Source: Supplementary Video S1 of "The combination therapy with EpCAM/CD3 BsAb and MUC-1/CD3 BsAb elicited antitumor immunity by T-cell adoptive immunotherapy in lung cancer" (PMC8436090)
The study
The authors treat activated human T cells with two bispecific antibodies, one against EpCAM and CD3 and one against MUC-1 and CD3, alone or together, and test how these T cells act on human lung cancer cells in culture and in mice.

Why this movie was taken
It is the live-imaging part of the cytotoxic T-lymphocyte (CTL) assays. T cells from human blood were activated with anti-CD3, anti-CD28 and IL-2, treated with both bispecific antibodies (10 µg/ml each, with IL-2, 72 h), washed, and put with H1975 non-small cell lung cancer cells at a stated 10 T cells per tumour cell. H1975 cells are labelled with Dil (red); T cells are labelled with Calcein-AM (green). Single two-colour panel from a live-cell workstation. The printed clock (h:min:s) runs from 0 to 9 h 40 min, about 5 min per frame judging by the frame count; the methods give a 24 h co-culture. Scale bar 51 µm. No control is shown alongside.

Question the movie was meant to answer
How do the treated T cells and the tumour cells behave over time when cultured together?

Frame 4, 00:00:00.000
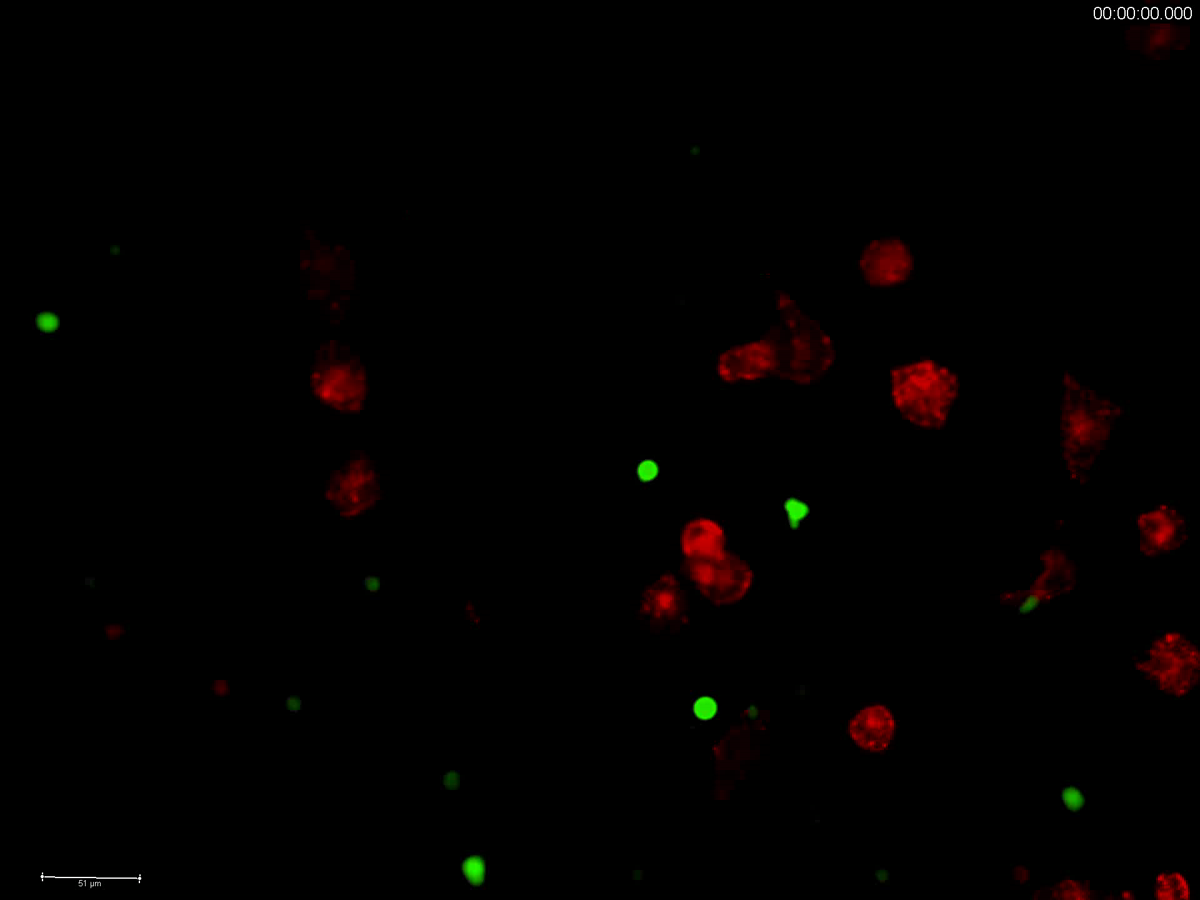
The system is a killing assay built on redirected recognition. Each bispecific antibody holds CD3 on a T cell with one arm and EpCAM or MUC-1 on a tumour cell with the other, so a T cell can be triggered whatever its own receptor recognises. The T cells were armed and washed, so probably only antibody still held on CD3 can act. In other work, such contacts form a synapse through which perforin and granzymes are delivered, and the target then rounds, blebs and dies. The movie tests whether the T cells find, hold and damage H1975 cells.

At time zero the two populations are largely separate. The H1975 cells, mostly 20–35 µm across, include spread, angular cells and rounder ones that may be incompletely attached; their speckled DiI suggests dyed membrane taken into endosomes. DiI stays in dead membranes, so its presence does not prove viability. Calcein needs esterase activity and an intact membrane, so the bright T cells, about 10 µm wide, are alive. Most are round; one is irregular, perhaps starting to crawl, and an elongated one already touches a tumour cell. Dimmer ones may be poorly loaded, leaking or out of focus. The T cells visible here only about match the targets, far from 10 to 1, but others may be too weakly loaded to show, so the true ratio cannot be read from this frame.

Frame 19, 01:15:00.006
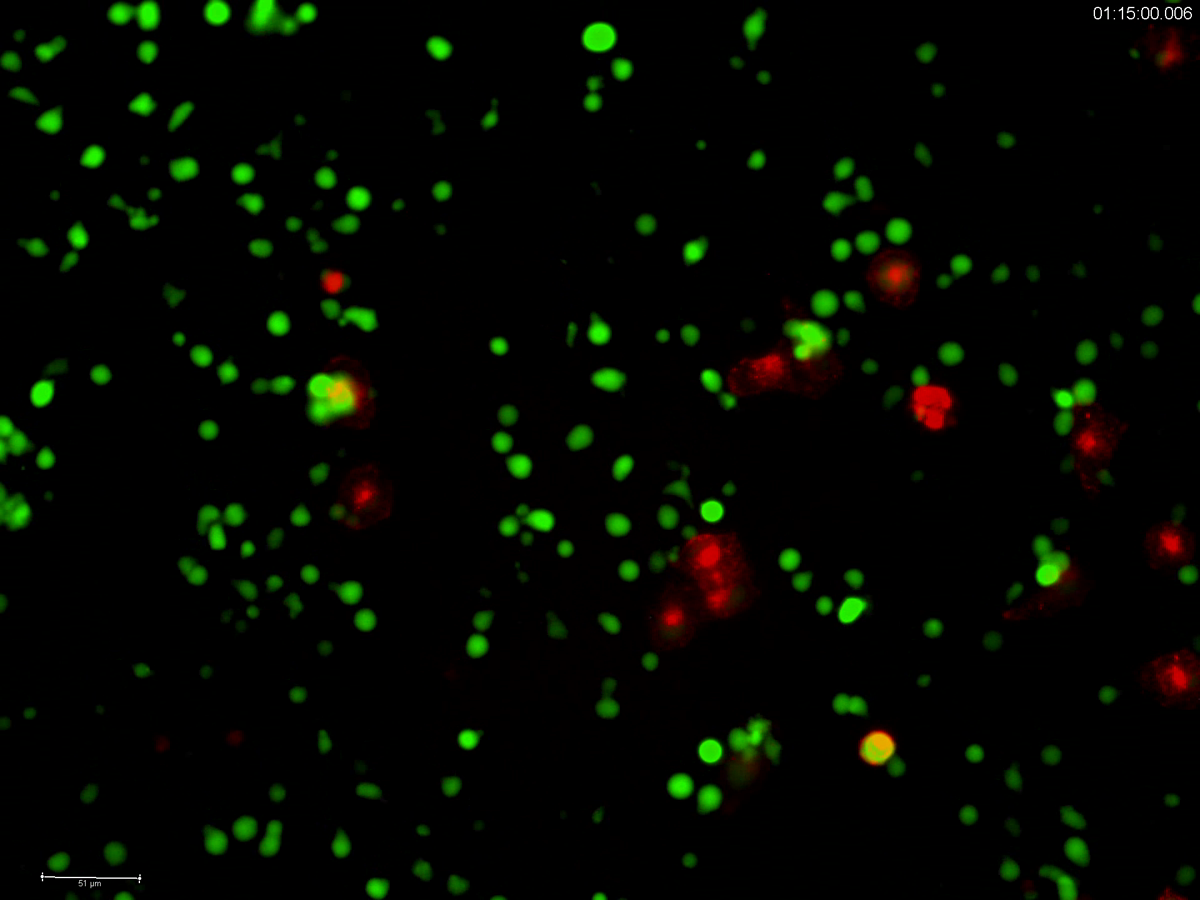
The T cells are now reaching their targets, and the first tumour cells are collapsing. About 200 calcein-positive cells surround fewer than 20 H1975 cells. Most appeared dim and brightened steadily in place without sharpening, so they were probably still converting residual dye rather than only settling into focus. Several have elongated, as crawling cells do. From about 35 min they gather unevenly, piling onto a few H1975 cells while the central trio stays nearly free. Clusters that persist suggest stable adhesion, plausibly through the antibodies.

One spiky H1975 cell gained calcein until 50 min, then lost it by 60 min as it shrank from about 28 to 21 µm and became lobed. Its membrane probably became permeable, as in lytic or late apoptotic death. Another, faint and spread with a T cell against it, condensed into a body about 13 µm wide between 35 and 40 min. A third, round cell has filled with calcein while contracting from about 23 to 17 µm and keeps the dye, so its membrane is still intact, and calcein no longer marks T cells alone. Without a control, antibody-driven killing is not established.

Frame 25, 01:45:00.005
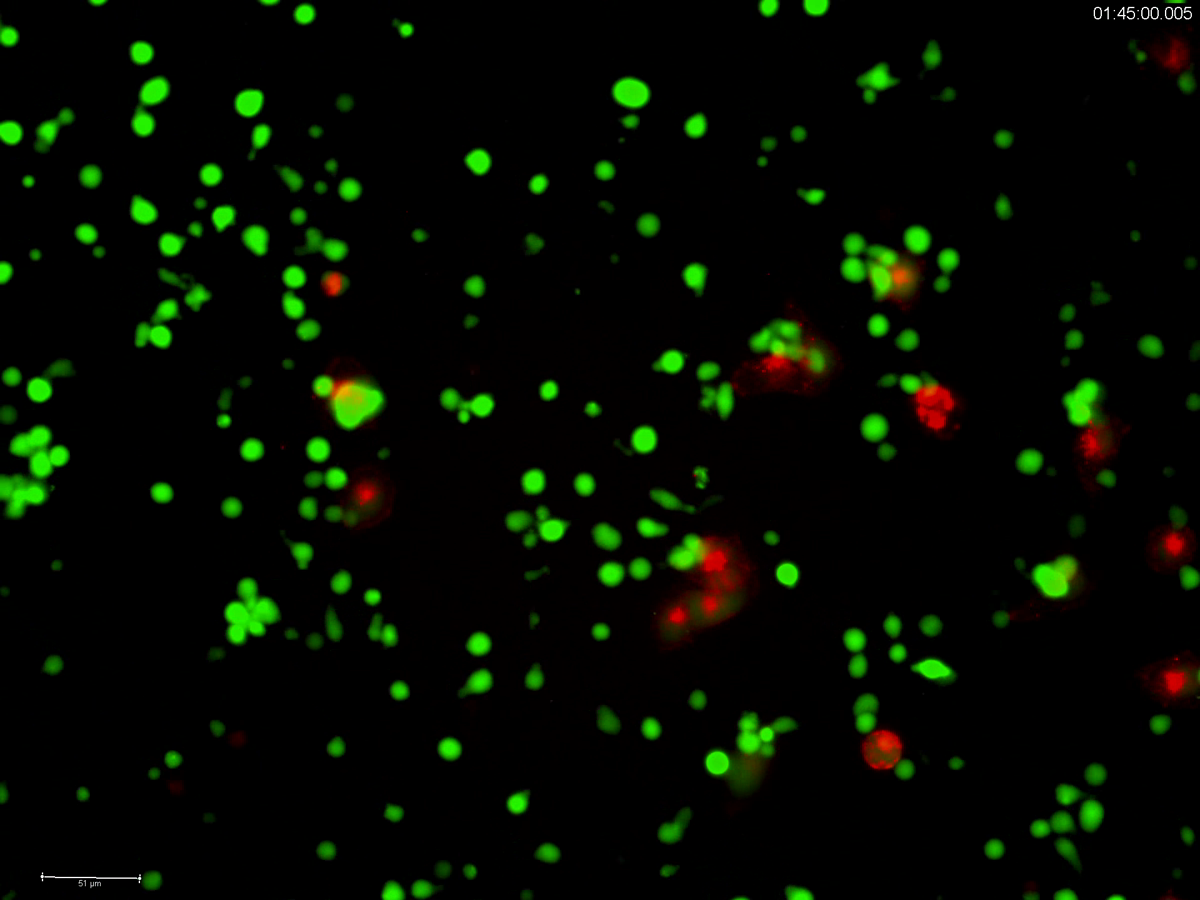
A second H1975 cell has now lost its membrane barrier, and it swelled first. The round, calcein-filled cell widened from about 17 to 21 µm between 1 h 15 and 1 h 40 min, held its dye until about 95 min, then lost most of it by 105 min, leaving a speckled DiI-labelled body. Swelling followed by loss within about 10 minutes favours lytic failure, either primary or at the end of apoptosis. Few T cells touch it, so earlier contact or pre-existing damage could also explain it. The first lobed cell remains as a DiI-labelled remnant.

Many free T cells move in a shared direction at roughly 2 µm/min, so slow flow probably carries them, and some encounters I linked to crawling may be passive. The T cells on tumour cells stay put, which strengthens the case for adhesion. They now surround the upper round H1975 cell, which is gaining calcein, and have reached the trio. On two targets, calcein has merged into a smooth mass, either packed T cells or dye inside the tumour cell. T cells also cluster together without visible tumour cells, so not all adhesion is target-directed.

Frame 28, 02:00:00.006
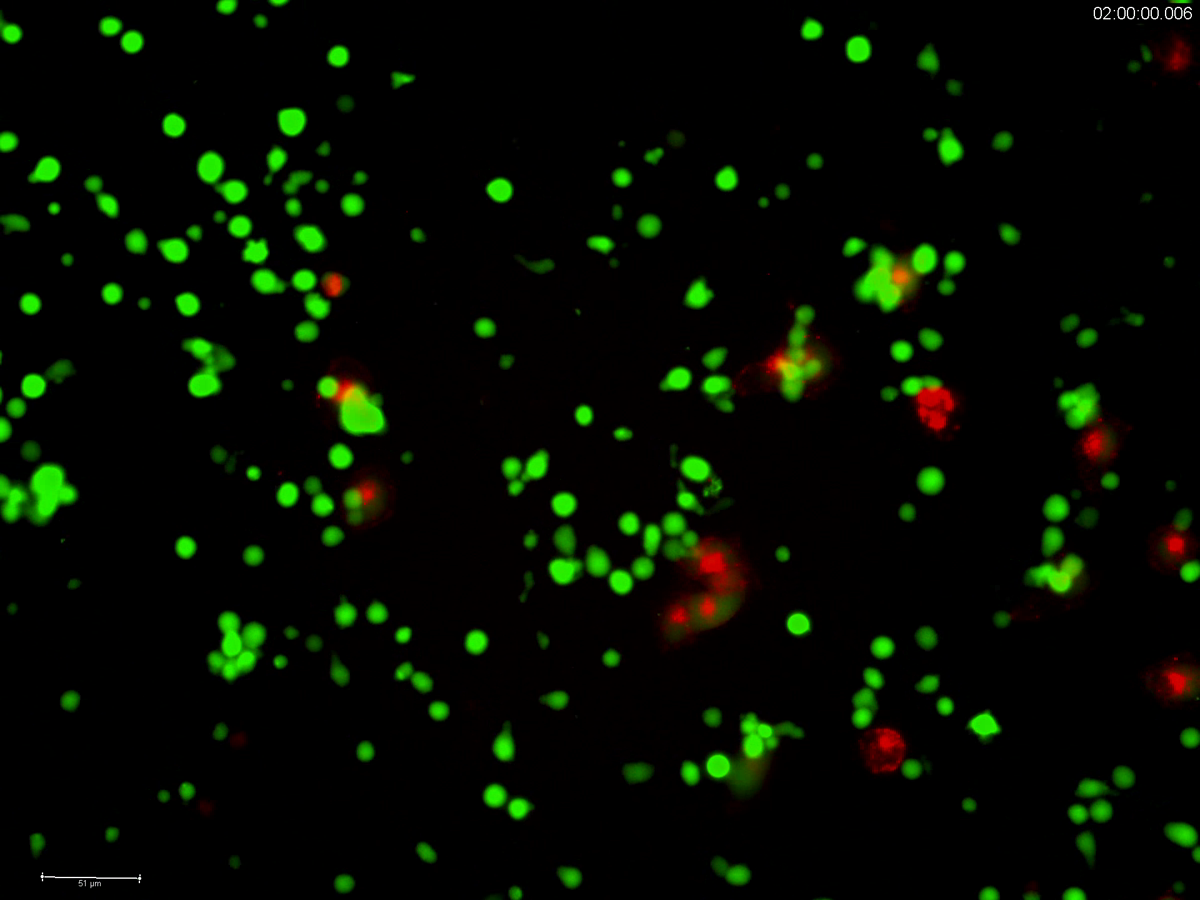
The interval is mainly one of T cells rearranging on their targets; no new H1975 cell clearly collapses. The two smooth calcein masses I left open now look mostly like packed T cells. The one on the left-hand target stretches away from the DiI-labelled body and then swings around its edge, while the one beside the right-hand cells opens into separate bodies. Attached T cells therefore keep moving over the tumour surface, probably making and shifting contacts rather than staying locked in one synapse. Around the upper round H1975 cell a loose ring has gathered to one side, and on the spread cell nearby, T cells have moved from its margin over its body.

The round cell that lost its calcein sheds the last trace by 1 h 55 min and does not refill, while its swollen body deflates into a ragged remnant, supporting lasting membrane failure. One lower cell of the trio looks slightly richer in calcein, but residual dye transfer or overlying T cells could explain that. Free T cells still drift together, and target-free clusters persist, the one at the left edge compacting, probably through T cell–T cell adhesion.

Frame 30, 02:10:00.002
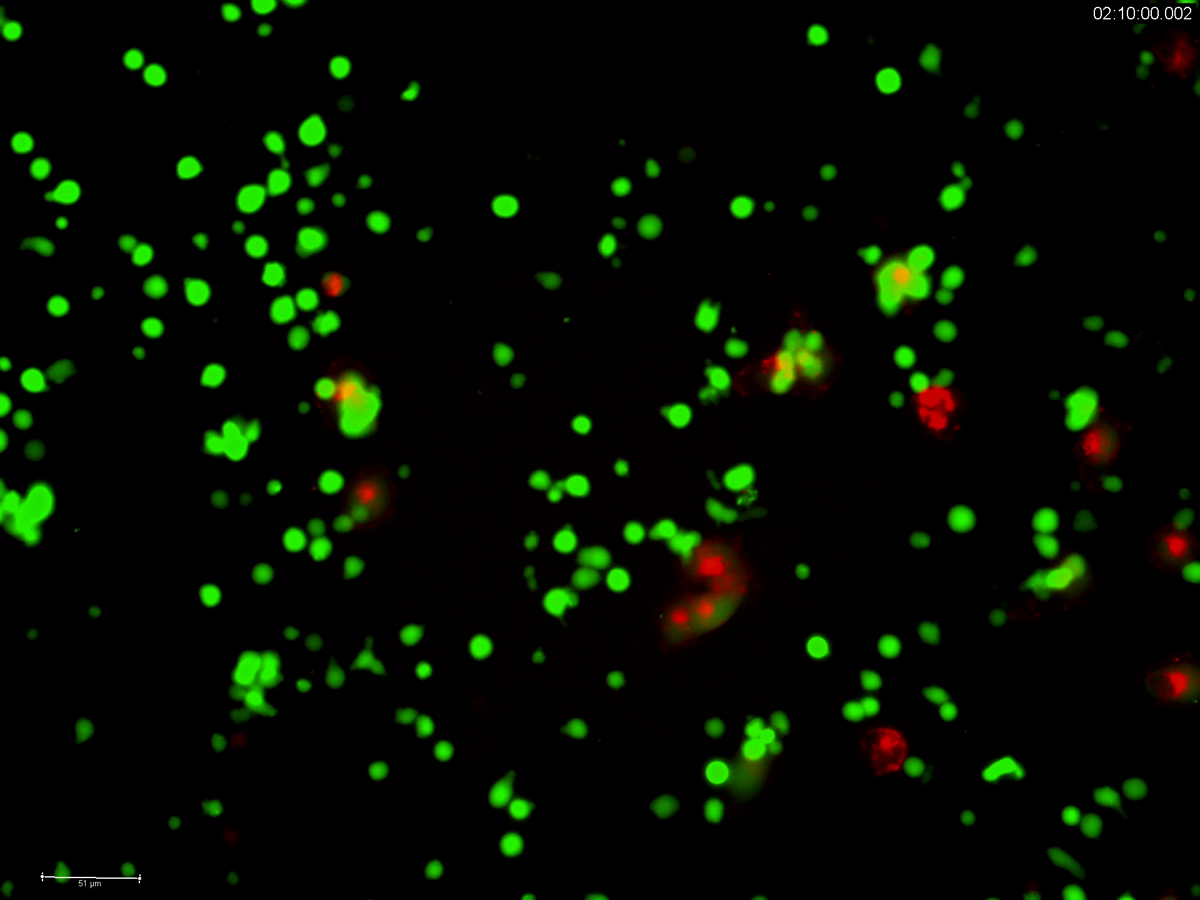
T cells are tightening their hold on some targets while their contacts on others stay loose, and no further H1975 cell visibly loses its membrane barrier. Around the upper round H1975 cell, previously separate T cells draw in against the DiI-labelled core. On the spread cell nearby, a stack reaching past its edge settles onto the body, and T cells have reached the upper cell of the trio. By contrast, two T cells overlying the lower left H1975 cell shift to its margin, so overlap there does not yet mean a stable synapse. In other work, delivered granzymes can take time to produce visible damage, so this quiet interval does not rule out killing.

Free T cells drift at different speeds, about 1 µm/min centrally but nearly 4 µm/min on the left, so my single 2 µm/min estimate was too simple. One left-hand target-free cluster travels with neighbouring single cells while compacting, suggesting T cell–T cell adhesion with little anchorage below. The two permeabilised remnants stay calcein-free.

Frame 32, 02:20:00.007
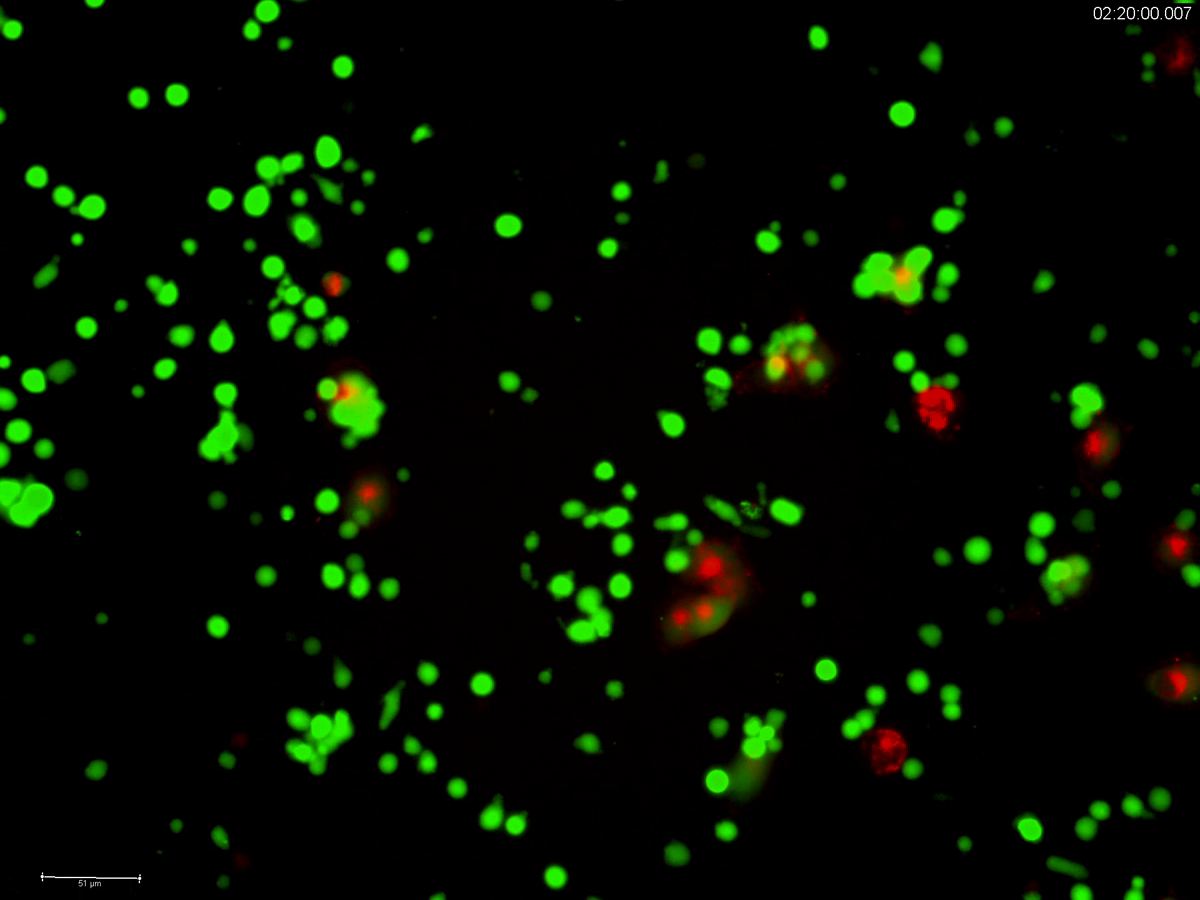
The T cells are still remodelling their contacts, with no new loss of the membrane barrier in any H1975 cell. On the upper round target they splay outward like petals but keep their bases against the DiI-labelled core, so the earlier tightening reverses without detachment. On the right, T cells stretched along one target gather into a compact rosette. The left-hand T cell mass broadens into lobes over its target. This looks like continuing adhesion with active shape change, probably as cells test the surface and compete for space. At the trio, only the upper cell's margin is contacted.

Target-free clusters are not equally mobile. The lower-left one travels about 40 µm, near 4 µm/min, and opens into separate round cells, so its compaction was transient. It passes a teardrop-shaped T cell that barely moves and is probably attached below. The cluster beside the left-hand target stays near its place and catches a drifting T cell, suggesting anchorage plus T cell–T cell adhesion.

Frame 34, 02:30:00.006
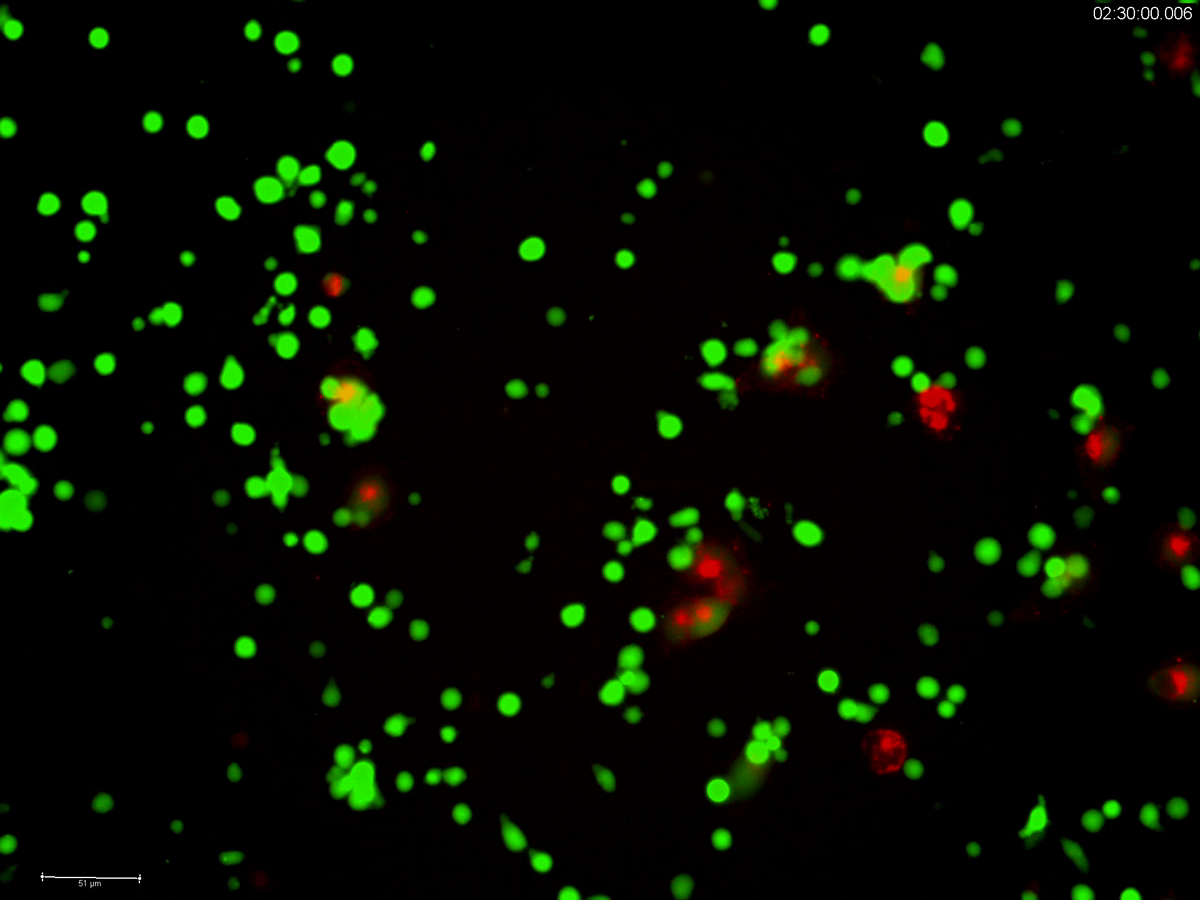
The T cells stay attached to several H1975 targets while rearranging, with no clear new loss of an H1975 membrane barrier. On the upper round target the splayed T cells close together again, except one that stretches outward yet stays joined by a narrow neck, suggesting active shape change against persistent adhesion. The right-hand rosette loosens into rounder T cells, whereas those on the neighbouring spread cell bunch toward one side of its body. On the left-hand target calcein now overlaps the DiI-labelled core, probably because T cells have moved over it; dye entering the tumour cell remains possible.

The cluster beside that target now travels about 40 µm and changes shape, so my inference of anchorage no longer holds; any attachment was temporary. The lower-left cluster also drifts but compacts again, showing that T cells can tighten and loosen their mutual contacts without a visible target. Drift also brings another T cell close to the trio's lower cell, but proximity is not yet adhesion.

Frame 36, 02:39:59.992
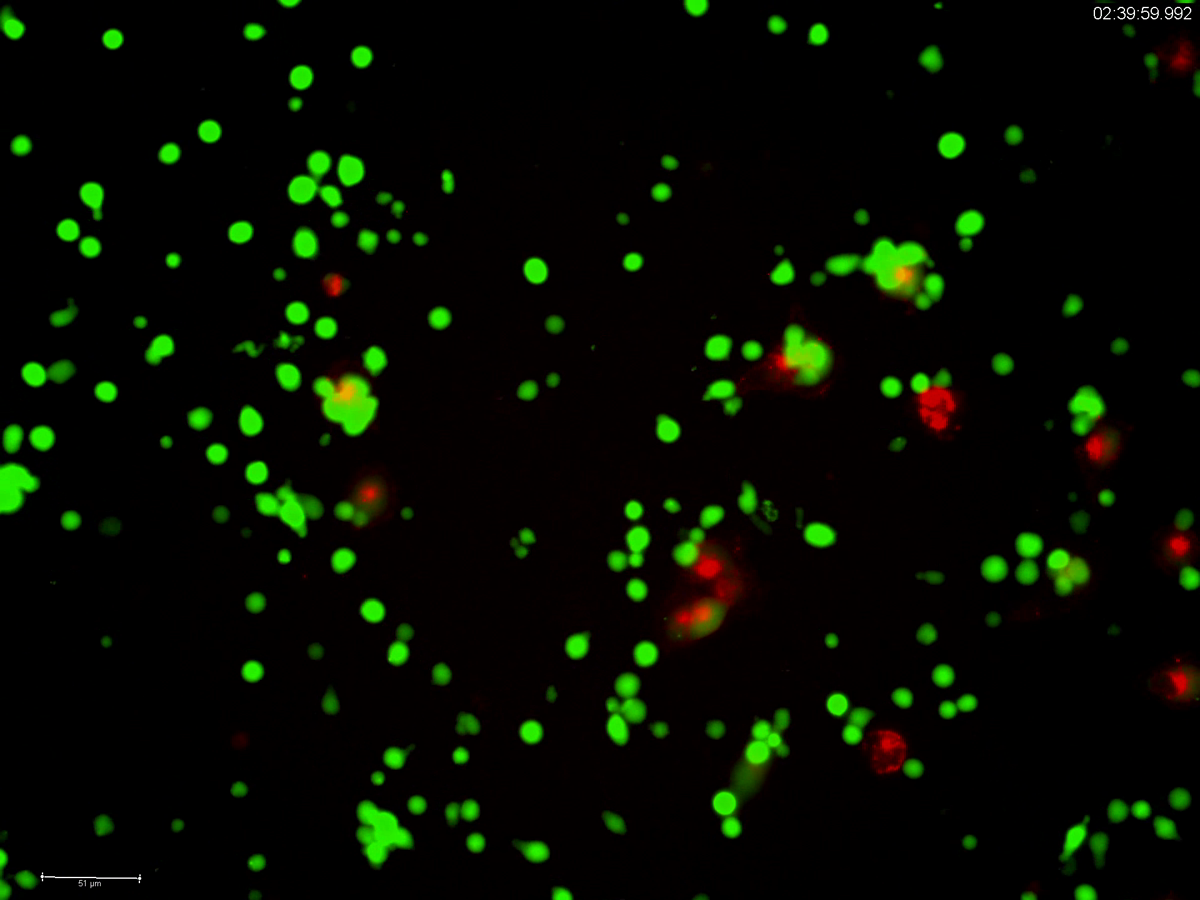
The T cells are selectively holding some H1975 cells while others drift past, with no clear new loss of an H1975 membrane barrier. On the spread target, separate T cells pack into a smooth mass to one side of the body, exposing part of the DiI-labelled core. This suggests tighter T cell–target and T cell–T cell adhesion, although dye inside the tumour cell cannot be excluded. On the upper round target they regroup on one flank, with the outstretched T cell still alongside. At the trio, the T cell on the upper cell stays put, whereas the one near the lower cell is carried about 18 µm past it, so that proximity did not become lasting adhesion.

Not all movement is passive. One T cell above the trio stretches into a rod and shortens again within 10 minutes, and another below moves against the general drift toward a T cell already held on an elongated, dim body, probably by crawling.

